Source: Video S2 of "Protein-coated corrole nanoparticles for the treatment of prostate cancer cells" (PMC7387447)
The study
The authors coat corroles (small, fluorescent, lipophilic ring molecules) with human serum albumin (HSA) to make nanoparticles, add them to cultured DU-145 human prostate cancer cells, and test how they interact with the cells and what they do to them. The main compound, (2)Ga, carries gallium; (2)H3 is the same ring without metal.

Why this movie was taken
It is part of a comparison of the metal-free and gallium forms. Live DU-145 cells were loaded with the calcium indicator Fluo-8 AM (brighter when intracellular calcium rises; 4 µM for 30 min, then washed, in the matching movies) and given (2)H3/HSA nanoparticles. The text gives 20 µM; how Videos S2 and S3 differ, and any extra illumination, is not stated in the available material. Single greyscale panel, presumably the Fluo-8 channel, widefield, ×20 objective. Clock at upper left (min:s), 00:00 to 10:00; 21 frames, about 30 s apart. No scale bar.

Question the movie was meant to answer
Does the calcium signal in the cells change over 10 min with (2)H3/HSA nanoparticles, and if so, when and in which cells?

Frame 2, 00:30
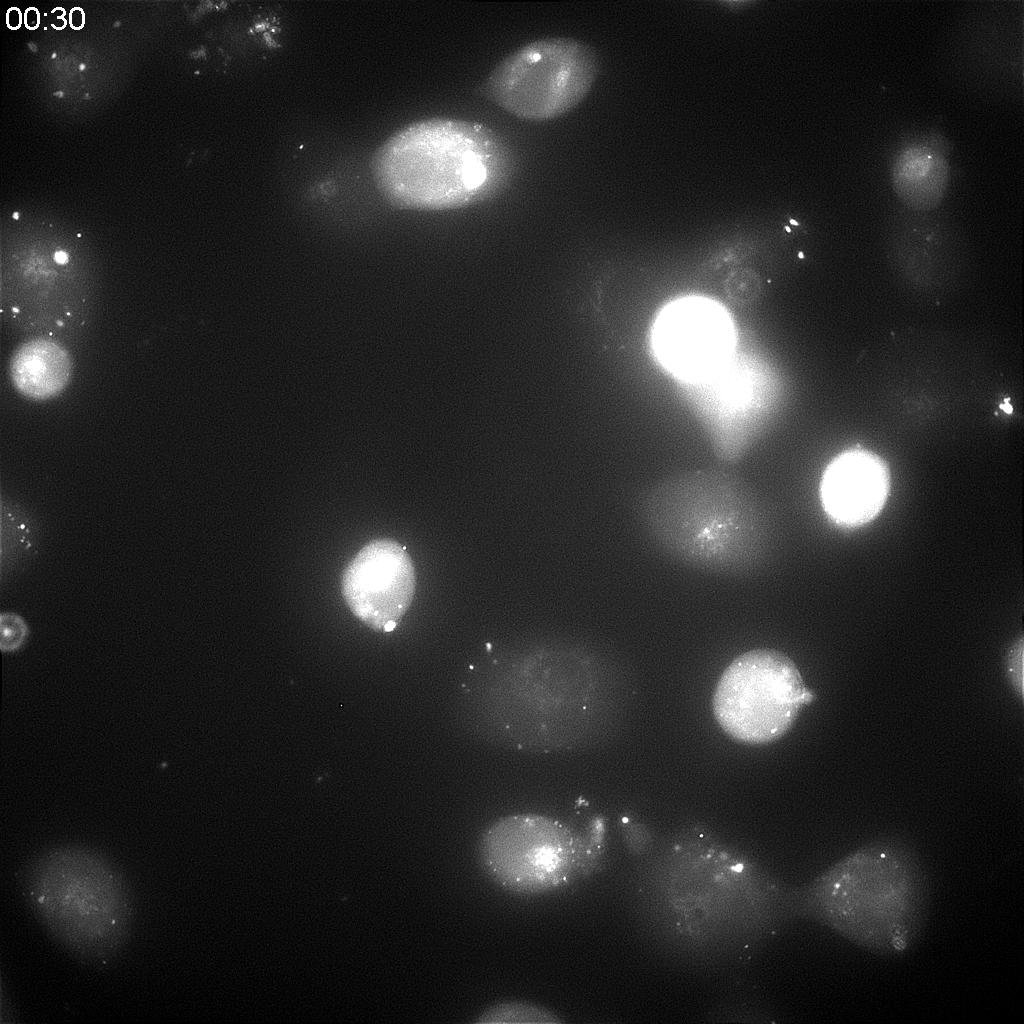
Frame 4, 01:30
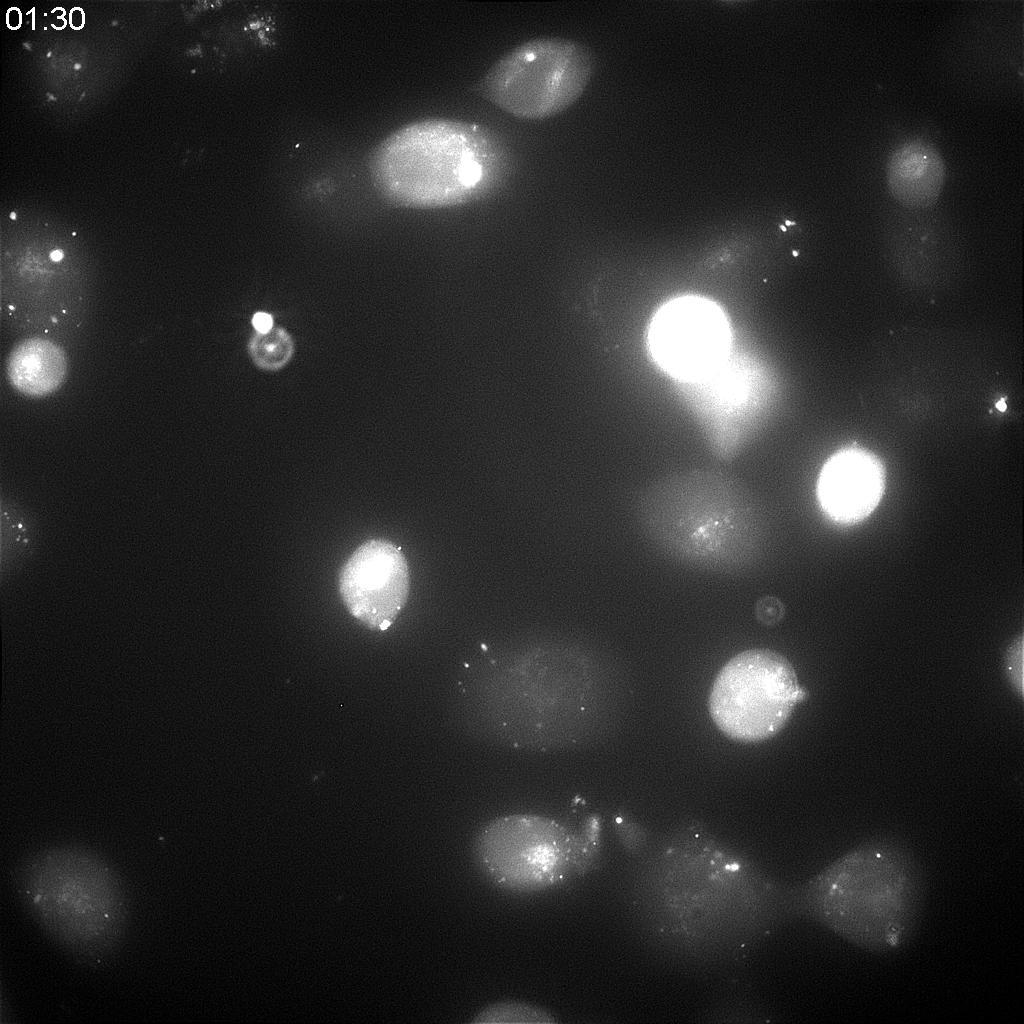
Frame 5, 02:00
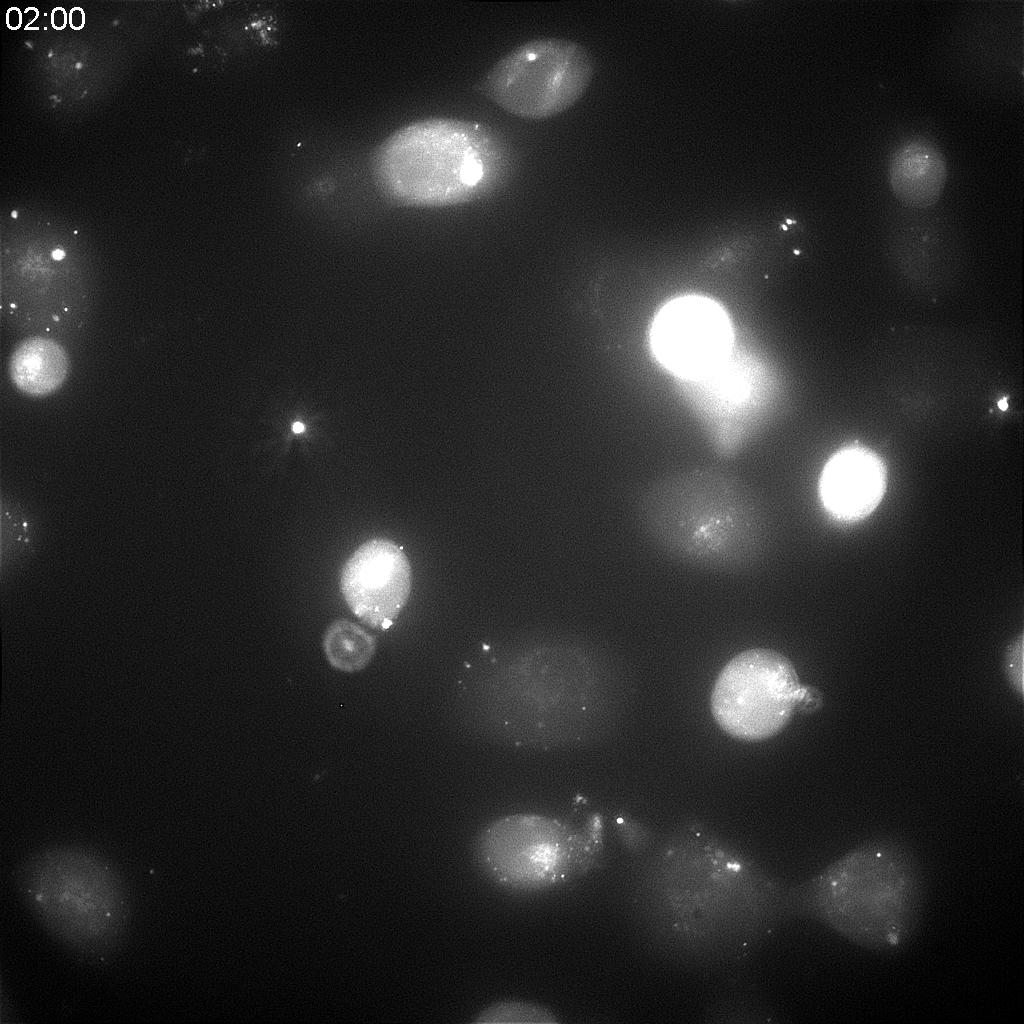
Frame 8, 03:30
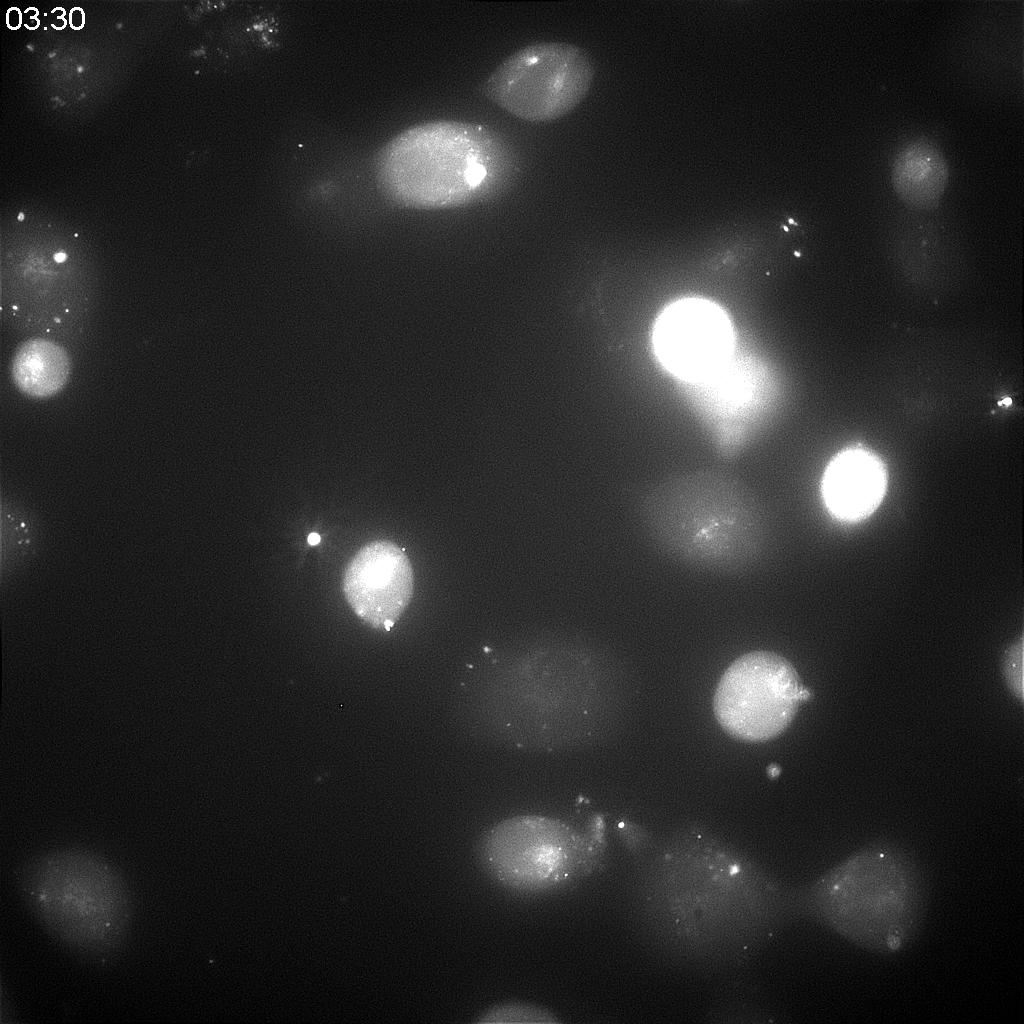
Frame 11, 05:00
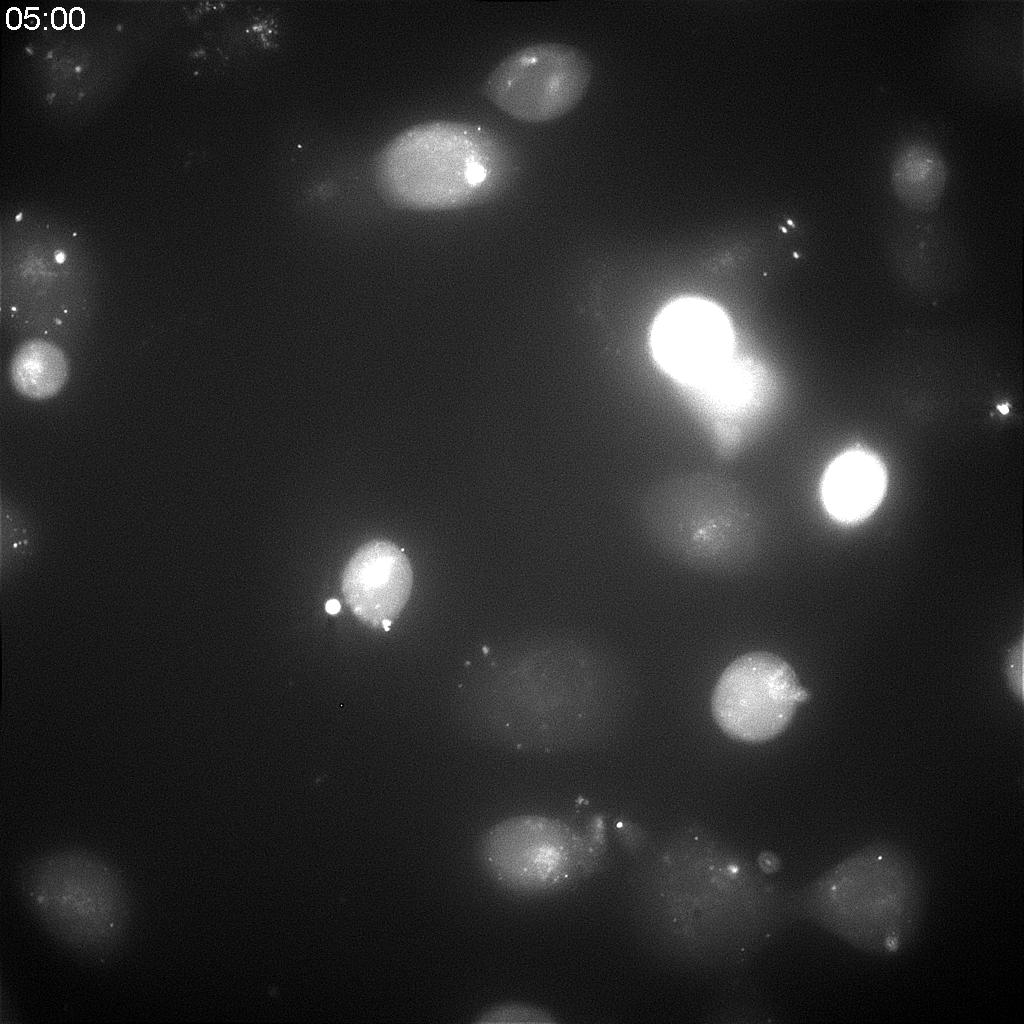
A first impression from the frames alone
The teardrop body seems to brighten while its saturated partner and the other cells fade. In the frames, the lower body starts as a soft, partly grey cone. From about 05:30-06:00 its upper part looks whiter and better defined, and it stays so to 10:00. Over the same time the saturated disc of the round partner appears slightly smaller. This was judged by eye, not measured, and it would be an exception to my notes, which say no unsaturated cell rises. Inference: this could be a late calcium rise in one susceptible cell, dye or calcium passing from the partner through a bridge or junction, or one cell pushing out a large bleb. The summary says a teardrop-shaped cell saturated from about 05:00 in the other metal-free movie, so a rare late responder is worth testing. Main alternatives are the body moving into focus and glare from the saturated partner.

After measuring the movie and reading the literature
Bright lobe sharpens without measurable extra light
A blurred bright lobe next to an overexposed cell does look whiter after about five minutes, but it was at least as bright at the start and the light that can still be measured in its tail stays level, so a change of shape or focus is more likely than a late calcium rise, although its failure to fade like 13 dimmer neighbours leaves a small true gain possible.

What cannot be tested comes first: the lobe's core is clipped, and the file has no z-stack, second dye or membrane marker, so cause is inferred. One result also goes against my reading: the lobe's measurable tail does not fade, whereas 13 of 13 other segmented objects do (median late/early 0.81).

The first reader saw one blurred, teardrop-shaped lobe beside an overexposed round cell become whiter from about 05:30. That impression is real. Its saturated area is 968-1106 pixels in frames 5-9 and 1295-1821 in frames 12-21. With the rise of the medium removed, the area above a fixed level grows 13%, mostly at frames 10-11. But the lobe did not begin grey. At time zero it was as saturated as later, so its course is decline, then partial recovery. Among 5 saturated objects in the movie, 2 partly recover, including the pair itself, and 3 fall steadily.

The unsaturated tail carries the same light early and late (ratio 1.004). Outer outlines of the lobe shrink slightly while inner ones grow by 5 to 22%, and its tip retracts. A knob and finer texture appear, and the step coincides with widening of the partner's edge (r = 0.77). Together these suggest an already bright structure rounding, blebbing or moving along the optical axis. Simple defocus is not shown: a blur model fits poorly and 17 small puncta do not blur.

A small true gain, or better dye retention in a dye-rich cell, remains the main rival, because level light among fading cells is a relative gain. Transfer from the partner fits the timing badly: both bodies shrink early and both rise slightly at frames 10-11.

The measure does detect a true responder. In the 20 µM metal-free movie, one teardrop cell goes from 1169 to about 7600 pixels and its integrated light from 86 to 120. Temporary gains of at least 13% occur in 3 of 6 bright objects under HSA alone, but sustained gains in 0 of 6; in the 20 µM metal-free movie sustained gains occur in 4 of 9.

Figure S3B prints this field, identifying it as Video S2 at 2 µM. The paper reports no calcium change with metal-free particles, does not plot it and does not mention this cell. The nearest other paper opened shows calcium rise, blebbing and dye loss in infected HeLa cells. This lobe does not challenge the paper; I judge it mainly a shape or focus effect.

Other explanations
1. Small true gain of calcium signal or better dye retention in a dye-rich, probably compromised cell (about 28%). For: level cone against median 0.81 in 13 of 13 dimmer objects; +13% area after medium removal; the saturated oval also partly recovers (1.08). Against: no absolute rise in unsaturated light; outer outlines shrink; step coincides with edge widening. Cone light includes scatter from the clipped core, so level light is only an indirect guide. A true responder looks very different by the same measure: in 20 µM (2)H3 one teardrop cell goes from 1169 to about 7600 px and integrated mean 86 to 120.

2. Glare or medium haze alone (about 8%). For: steady background rise. Against: effect survives local subtraction, has local spots, and the disc that would cast the glare does not grow.

3. Transfer of dye or calcium from the partner (about 3%). Against: the disc shrinks mainly in frames 1-7, when the lobe also falls, and both rise slightly at frames 10-11. No bleaching or tracer test is possible.

4. Bleb pushed out by the lobe. Compatible with the best explanation; a knob is seen, but a bleb cannot be told from structure moving into focus.

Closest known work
PMC7387447 (source; opened): same field printed in Fig. S3B; reports no calcium change and no single-cell exception.

PMC11633230 (opened at matching passages), nearest other paper: Fluo-4-loaded HeLa cells infected with Bordetella show a sustained calcium rise, then membrane blebbing, then loss of dye signal on permeabilization. Same: bright cell, possible blebbing, single-wavelength dye. Differs: other cell and agent, and a clear rise. What is left as new here is only one lobe's partial recovery at level measurable light, which is not a biological result.

PMC7247012 and PMC6639931 (not opened; search abstracts only): Fluo-8 and electropores; blebbing in a DU145 subline.

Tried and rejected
- Threshold areas using a background box beside the oval: the box lay in its halo and gave false zeros; redone with three clean medium regions.
- Puncta "concentration" as focus index: confounded by noise as puncta fade; replaced by Gaussian widths of 17 puncta, which show no blurring.
- Gaussian-blur model between early and late cone: poor in both directions.
- My earlier statement that HSA-control bright cells make a 13% change ordinary: narrowed. Temporary gains occur in 3 of 6 HSA objects, sustained gains in 0 of 6.
- Transfer between partners: timing is against it.
- Searches: no matching report found in openly licensed PubMed Central.

